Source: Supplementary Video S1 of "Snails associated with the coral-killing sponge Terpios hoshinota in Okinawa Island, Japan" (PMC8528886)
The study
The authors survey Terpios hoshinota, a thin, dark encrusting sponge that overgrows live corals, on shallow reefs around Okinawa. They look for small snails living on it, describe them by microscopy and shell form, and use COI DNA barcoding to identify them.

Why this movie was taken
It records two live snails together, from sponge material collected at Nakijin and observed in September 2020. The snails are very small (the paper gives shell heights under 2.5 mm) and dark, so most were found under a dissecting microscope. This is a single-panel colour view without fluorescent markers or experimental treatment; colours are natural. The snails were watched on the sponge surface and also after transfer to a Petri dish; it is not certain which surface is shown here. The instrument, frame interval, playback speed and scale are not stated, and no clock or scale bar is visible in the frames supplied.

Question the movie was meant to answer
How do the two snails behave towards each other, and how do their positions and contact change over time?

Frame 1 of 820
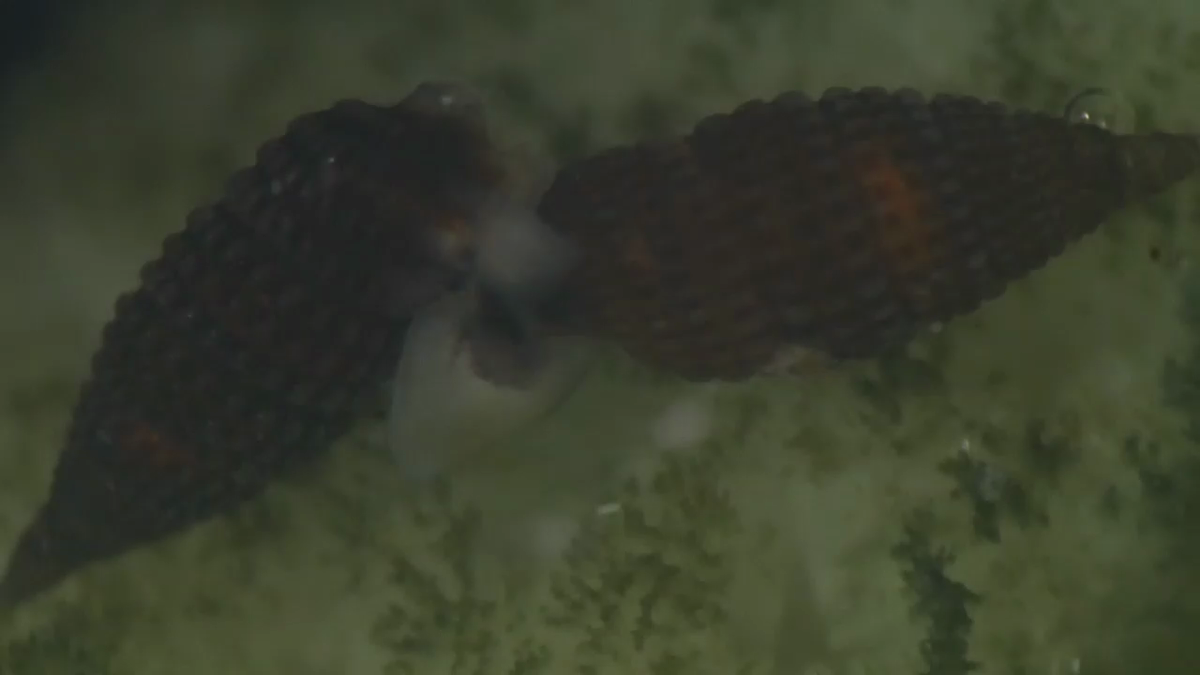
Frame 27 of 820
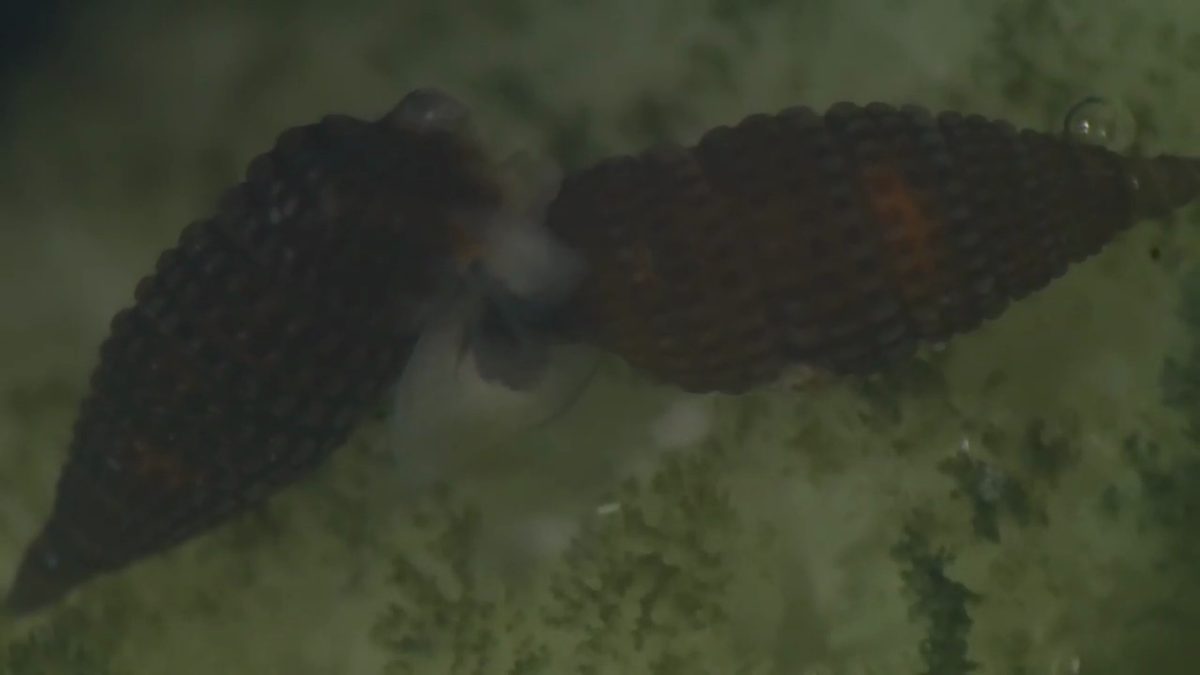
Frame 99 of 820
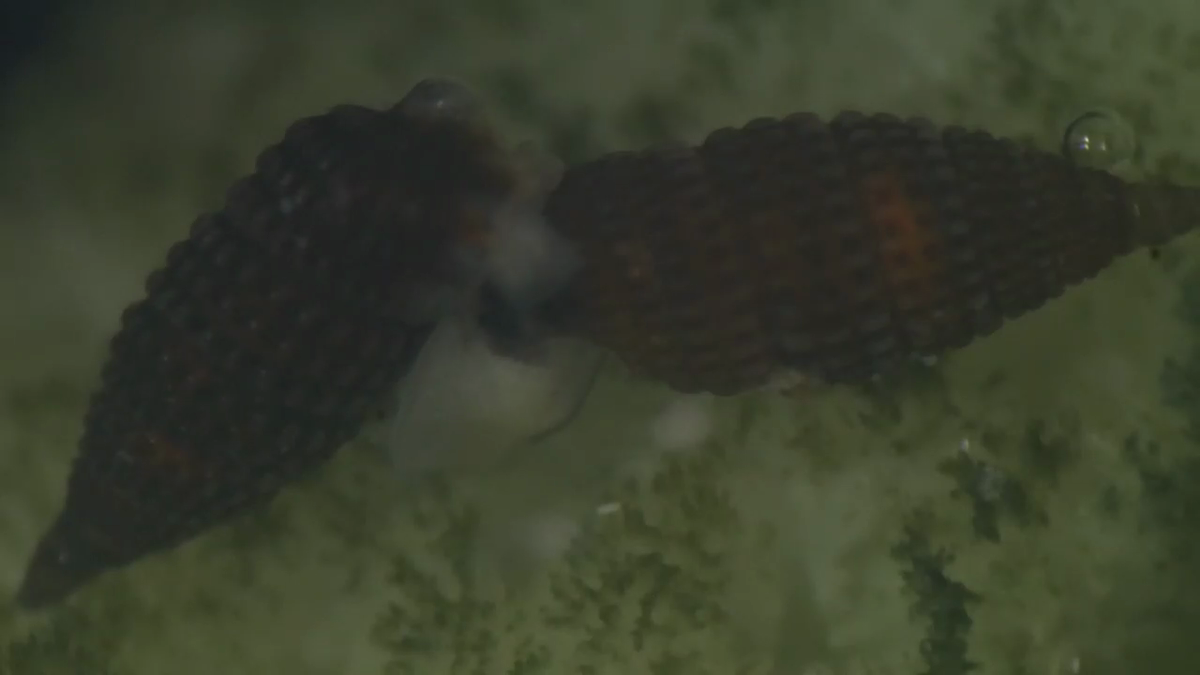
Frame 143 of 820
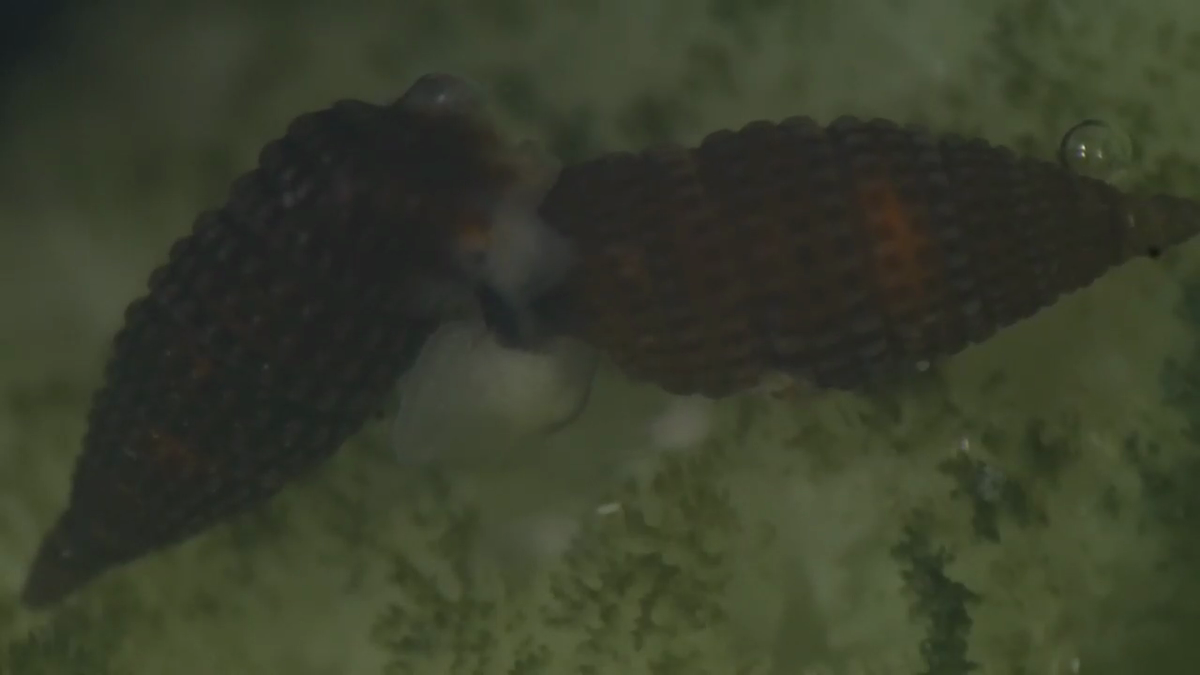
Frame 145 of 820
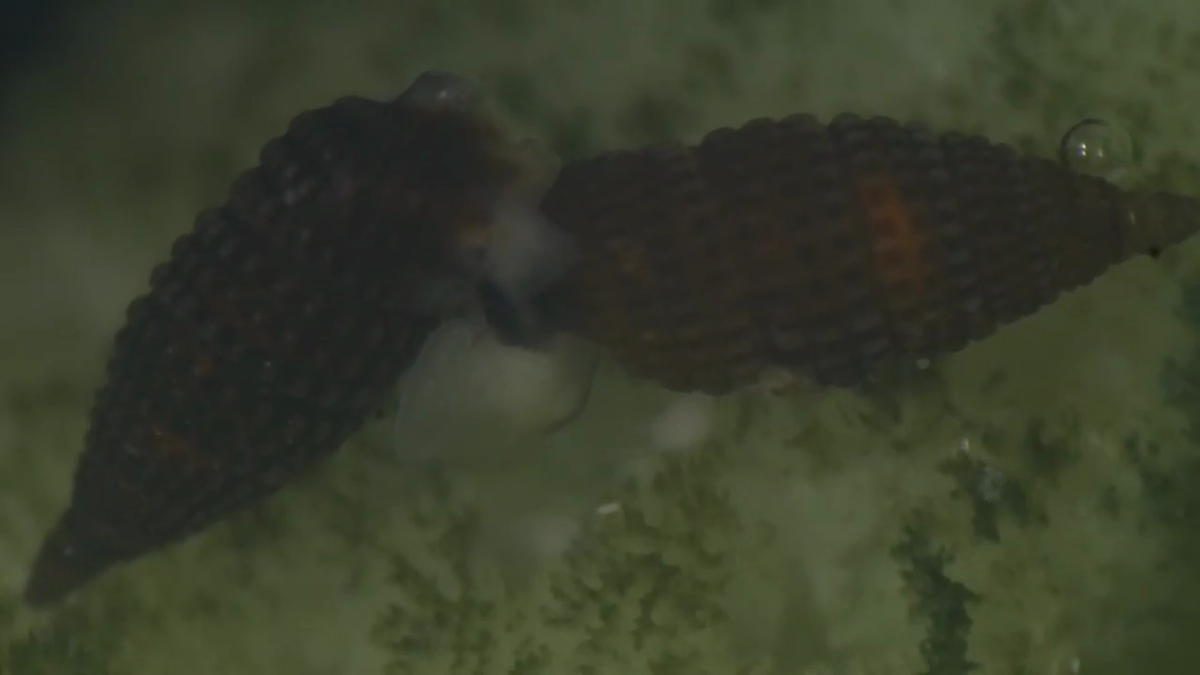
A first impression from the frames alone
The snails keep one aperture-to-aperture contact all movie, with shells end to end and neither mounted on the other. Frames: pale tissue bridges the apertures in every sampled frame from 1 to 819, through pivots, rolls, reversals and a close visitor. Neither snail climbs on the other or withdraws. Established: many cerithioid and triphoroid snails lack a penis, so the lack of a visible transfer organ is weak evidence against mating. Inference: a flexible coupling of the two mantle openings, able to turn without breaking, would suit sperm or spermatophore transfer, and such behaviour may be little documented in snails this small. Inspection, mucus adhesion, entanglement or a contest would look similar. Neither the start nor the end of contact was recorded.

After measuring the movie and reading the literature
Tiny sponge snails mate end to end, unmounted
In one filmed pair of sponge-dwelling snails, the shells stay joined end to end by soft tissue in all 410 frames examined while they swivel, very probably the mating behaviour the authors already reported, though sperm transfer is not shown.

Sperm transfer, the sexes and the tissue in contact cannot be tested on this movie. What can be tested is the contact, in one pair.

Two small dark snails lie end to end with pale soft tissue between their shell openings. The two shells form one joined dark region in 410 of 410 decoded frames, at each of five thresholds; blanking a strip at the pale wedge reduces this to 0 of 410. The background stays still to within 2 pixels while the wedge moves up to 105. Meanwhile the bend between the shell axes goes from 40 to 50, down to 23, and back to 34 degrees. The contact therefore behaves as a pivot, and persists when a third shell appears at about frame 707 and leaves by about 783. Neither snail is on the other in the frames viewed.

Some results limit this. The wedge changes in appearance after about frame 700: its match to frame 1 falls to as little as 0.30. Grey strands and a broad foot-like sheet lie beside it. So 'joined throughout' is counted, whereas 'one unchanged contact' is not secure in the last part. A first joined test gave 137 of 410, traced to a misplaced seed.

The most likely meaning is mating, and the authors already say so. They saw it twice and report that it continued after transfer to a dish; the supplement calls this movie mating behaviour of Joculator sp.. Figure 5a shows a similar contact, with an arrow at a pointed white structure overlapping the partner's shell lip, though it may be the same pair. Figures 3 and 4 show single snails only.

The proposed mechanism, coupling of the mantle openings for sperm or spermatophore transfer, is plausible but untested. A relative in the same superfamily lacks a penis and has an open pallial gonoduct. Inspection, adhesion by mucus or foot, or a same-sex pairing could look alike.

The posture differs from the mounting described for Littorina and Pila. Ten searches found no openly licensed account of mating posture in this family, but the older literature is poorly covered. The nearest paper is the source itself; what is left as new is a measurement of one clip. Interest is modest. Fixing joined pairs for micro-CT or sections, and sexing both animals, would settle it.

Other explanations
1. Pre- or post-copulatory contact, or mate inspection: about 20%, counted within the 80% for mating-related contact. For: no start or end filmed. Against: contact is steady and, by the authors' account, outlasted handling. 2. Mucus or foot adhesion, one snail using the other as substrate: about 12%. For: a wide foot-like sheet lies in the contact zone, and soft tissue overlying a lip would look the same. Against: apertures meet again in Fig. 5a. 3. Contest or same-sex pairing: about 5%. For: sexes unknown. Against: no withdrawal or obvious pushing apart, though the shells swivel. 4. Overlap in projection without contact, or camera drift: about 3%. Against drift: rod fixed within 2 px while the wedge moves 105. Overlap in depth is not excluded by the joined test, only made unlikely by co-motion.

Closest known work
Nearest: PMC8528886 (opened), the source itself: same movie, already named mating, posture pictured. Left as new: only the measurements of persistence and swivelling in this one clip. PMC8360822 (opened): Pseudomohnia, a newtoniellid in the same superfamily Triphoroidea, no penis, open pallial gonoduct; anatomy only, a different family, no live mating. PMC2918498 (opened): Littorina males mount the shell and insert a penis from the right side, a contrasting posture. PMC11915017 (opened): Pila pesmei, mounting and penis-sheath insertion, also a contrast. PMC7817654 (opened by keyword): includes Joculator taxonomy; no mating passage found. Ten searches found no openly licensed account of cerithiopsid or triphorid mating posture; older malacological journals are mostly outside this search, so this is weak evidence of absence.

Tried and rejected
Camera drift: rejected. Splicing: no jump found, large differences recur at multiples of 30 frames, probably codec keyframes. Local-feature angles replaced by whole-shell axes because surface features shift as shells roll. First joined test (137 of 410) replaced after its left seed proved off the mask. Fixed wedge template: fails after about 700, kept as evidence against unchanged contact. Assigning the wedge to one snail: undecided. Duration in seconds: playback speed not given; the third shell's entry within about 12 frames would be fast for a crawling snail at 30 frames per second, so time-lapse or disturbance is possible. Other movies as controls: unsuitable.

